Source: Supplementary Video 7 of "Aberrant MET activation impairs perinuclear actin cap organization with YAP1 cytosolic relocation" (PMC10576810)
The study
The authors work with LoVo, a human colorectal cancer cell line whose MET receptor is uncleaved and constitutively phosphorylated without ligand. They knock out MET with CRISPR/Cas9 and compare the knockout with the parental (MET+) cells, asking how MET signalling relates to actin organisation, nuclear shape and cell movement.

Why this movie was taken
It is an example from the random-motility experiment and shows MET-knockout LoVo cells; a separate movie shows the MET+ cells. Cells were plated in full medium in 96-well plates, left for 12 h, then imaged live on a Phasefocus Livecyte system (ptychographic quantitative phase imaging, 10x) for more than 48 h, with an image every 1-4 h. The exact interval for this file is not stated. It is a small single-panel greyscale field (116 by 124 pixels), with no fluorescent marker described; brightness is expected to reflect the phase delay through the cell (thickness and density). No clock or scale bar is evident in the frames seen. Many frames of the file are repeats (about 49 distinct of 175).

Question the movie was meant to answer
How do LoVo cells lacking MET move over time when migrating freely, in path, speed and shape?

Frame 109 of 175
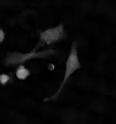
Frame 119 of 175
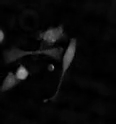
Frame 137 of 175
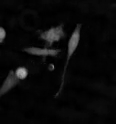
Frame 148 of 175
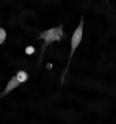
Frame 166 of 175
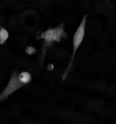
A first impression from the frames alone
The bipolar cell nearly splits in two, with no obvious nuclear hump and its neck at the sister's strand. Seen: at 119-133 the cytoplasm is divided between two thin fans joined by a stalk that almost vanishes, and neither fan shows the thick central body of the other cells. The narrowest zone lies about where the sister's strand meets or crosses the stalk. The pieces then recoil into one band at 137. Known: opposing traction can tear cells apart (cytofission), and a stretched nucleus can be deformed or ruptured. Inference: this may be aborted cytofission with a very flattened nucleus pulled into one fan or the stalk, and the crossing strand may locally constrain the neck. This bears on the study's interest in nuclear shape and offers a mechanical route to the death that follows.

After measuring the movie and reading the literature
Overstretched cell nearly splits, recoils, then probably dies
In one movie, one flat cancer cell lacking MET (1 of 1 such events seen) was stretched into two fans joined by a barely visible thread for two to three images, about two to three hours, then drew back into one piece, rounded up and lost most of its signal.

What cannot be tested comes first: there is no nuclear or membrane marker, no force readout, and only one MET-KO Livecyte movie. This is one event in one cell, so nothing here speaks to MET loss as a cause.

What is seen: a daughter of the division at frame 44 spreads into a very flat cell, becomes two-ended and thins in the middle. The movie has 49 distinct images, about one per hour if the run is just over 48 h. A waist shows in four images. In two of them, at 124 and 127, the stalk falls to 9-10 grey levels, from 31-56 at 117, and it recovers in part at 131. That value is only modestly above noise, because it is a maximum over nine rows, so a break below resolution cannot be ruled out. The left fan holds about 42-50% of the signal, depending on method. By 135 the cell is one short band. Its summed signal dips 18% between 120 and 127 and rises 23% by 138, so no piece is seen lost, but conservation is rough.

Two parts of the first reading weaken. Both fans are thinner than other cells (peaks 48-62 against 80-104), yet the right fan has a compact maximum. The thickest point moves from x 29 at 106 to x 50-51 from 120 on. This may be the nucleus entering one fan. Against that, the strand overlaps the spot at 113-117, and peak/mean (right 1.85-1.92, left 1.68-1.80, sister 1.79-1.86) does not separate the fans cleanly. Second, the neck is 5-8 pixels from the sister's strand at 124 and 127 and adjacent only at 131, so local pinching is unlikely.

The best explanation, at about 65%, is opposing traction in a cell that is not dividing, with release at one end. Failed cytokinesis is unlikely because the cell stayed flat and unrounded from its birth to the neck. The later round body drops from 9961 to 3682 in one image, which fits death, though these sums are noisy. Cause and consequence are open; a sick cell that failed to retract fits too.

The paper shows MET-KO cells as larger, flatter and more elongated and uses this movie as a motility example; the passages read do not mention the event. Traction splitting is known, as is a reversing waist in mitosis. Sampled frames of the MET+ and TPR-MET movies show none, 0 of 2, but MET+ cells there are mostly round. I rate it a vivid single case of a known kind.

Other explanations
These are not all exclusive. 1) Neck pinned or pinched by the sister's strand: about 15%. For: they cross, and the neck is adjacent to the foot at 131. Against: minimum 5-8 px away at 124 and 127; the strand crosses an intact band at 135. 2) Late or failed cytokinesis: about 5%. Against: division at frame 44, then one flat body with no rounding before the neck. A cell with two nuclei is not excluded, as the left fan has its own maximum of 48-50. 3) Brief complete split and re-joining: about 5%. For: thread near noise. Against: a severed left part would be expected to recoil away, yet it moved toward the right. 4) Two overlapping cells: about 3%; against: followed image by image from one cell. 5) Display floor exaggerating the thinness: likely contributes to how thin the thread looks, about 7% that it explains the neck; against: strands and tails of similar faintness show in the same fields. 6) Already sick cell failing to retract: about 25%, compatible with the main reading. For: summed signal 11-13 thousand with no clear growth, while the sister goes from 15.4 to 18.8 thousand over 113-138. 7) Nuclear rupture: cannot be tested.

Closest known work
Nearest opened: PMC2645504 (passages), a model of crawling and cytofission that cites cells lacking myosin II tearing into fragments outside the cell cycle by several leading edges, and simulates a thin cable between two parts moving apart. Same: opposing fronts, thin cable, no mitosis needed. Differs: Dictyostelium and theory, split goes on, no recoil or death. PMC6702736 (passages): human fibroblasts with an uncut division bridge split by traction on re-adhesion after 6-9 h. Same: traction on a thin bridge in human cells. Differs: two nuclei, leftover of division. PMC2669054 (passages): mitotic constriction that stops and reverses in tumour cells. Same: a waist reverses. Differs: mitotic. PMC12757058 and PMC7265309 (openings only): competing protrusions; microtubules keeping branched migrating cells coherent. Left as new: only that one LoVo MET-KO cell did this, recoiled, and later lost its signal. Nothing was found on MET loss, but the search covers titles and abstracts of open papers only.

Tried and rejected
A check failed on an attribute. Global thresholding merged this cell with neighbours at several times. A full-column sum was contaminated by the cell below. Ridge-tracked totals at 120 and 124 include some neighbour signal, so fixed windows were also used, but those cut the left fan's tip at 131. Peak/mean as a nucleus test did not separate left fan, right fan and sister cleanly. Mass conservation came out only to about 20%. Sampled frames of Videos 6 and 8 showed no two-fan state: Video 6 mostly round cells, which may not form such necks at all; Video 8 spindle cells and one lasting bilobed pair. No automated neck search was run on those movies. Videos 3 and 5 uninformative. Searches 27, 28, 32-34 returned nothing closer. All 40 calls are used, so no further test was run for this revision.

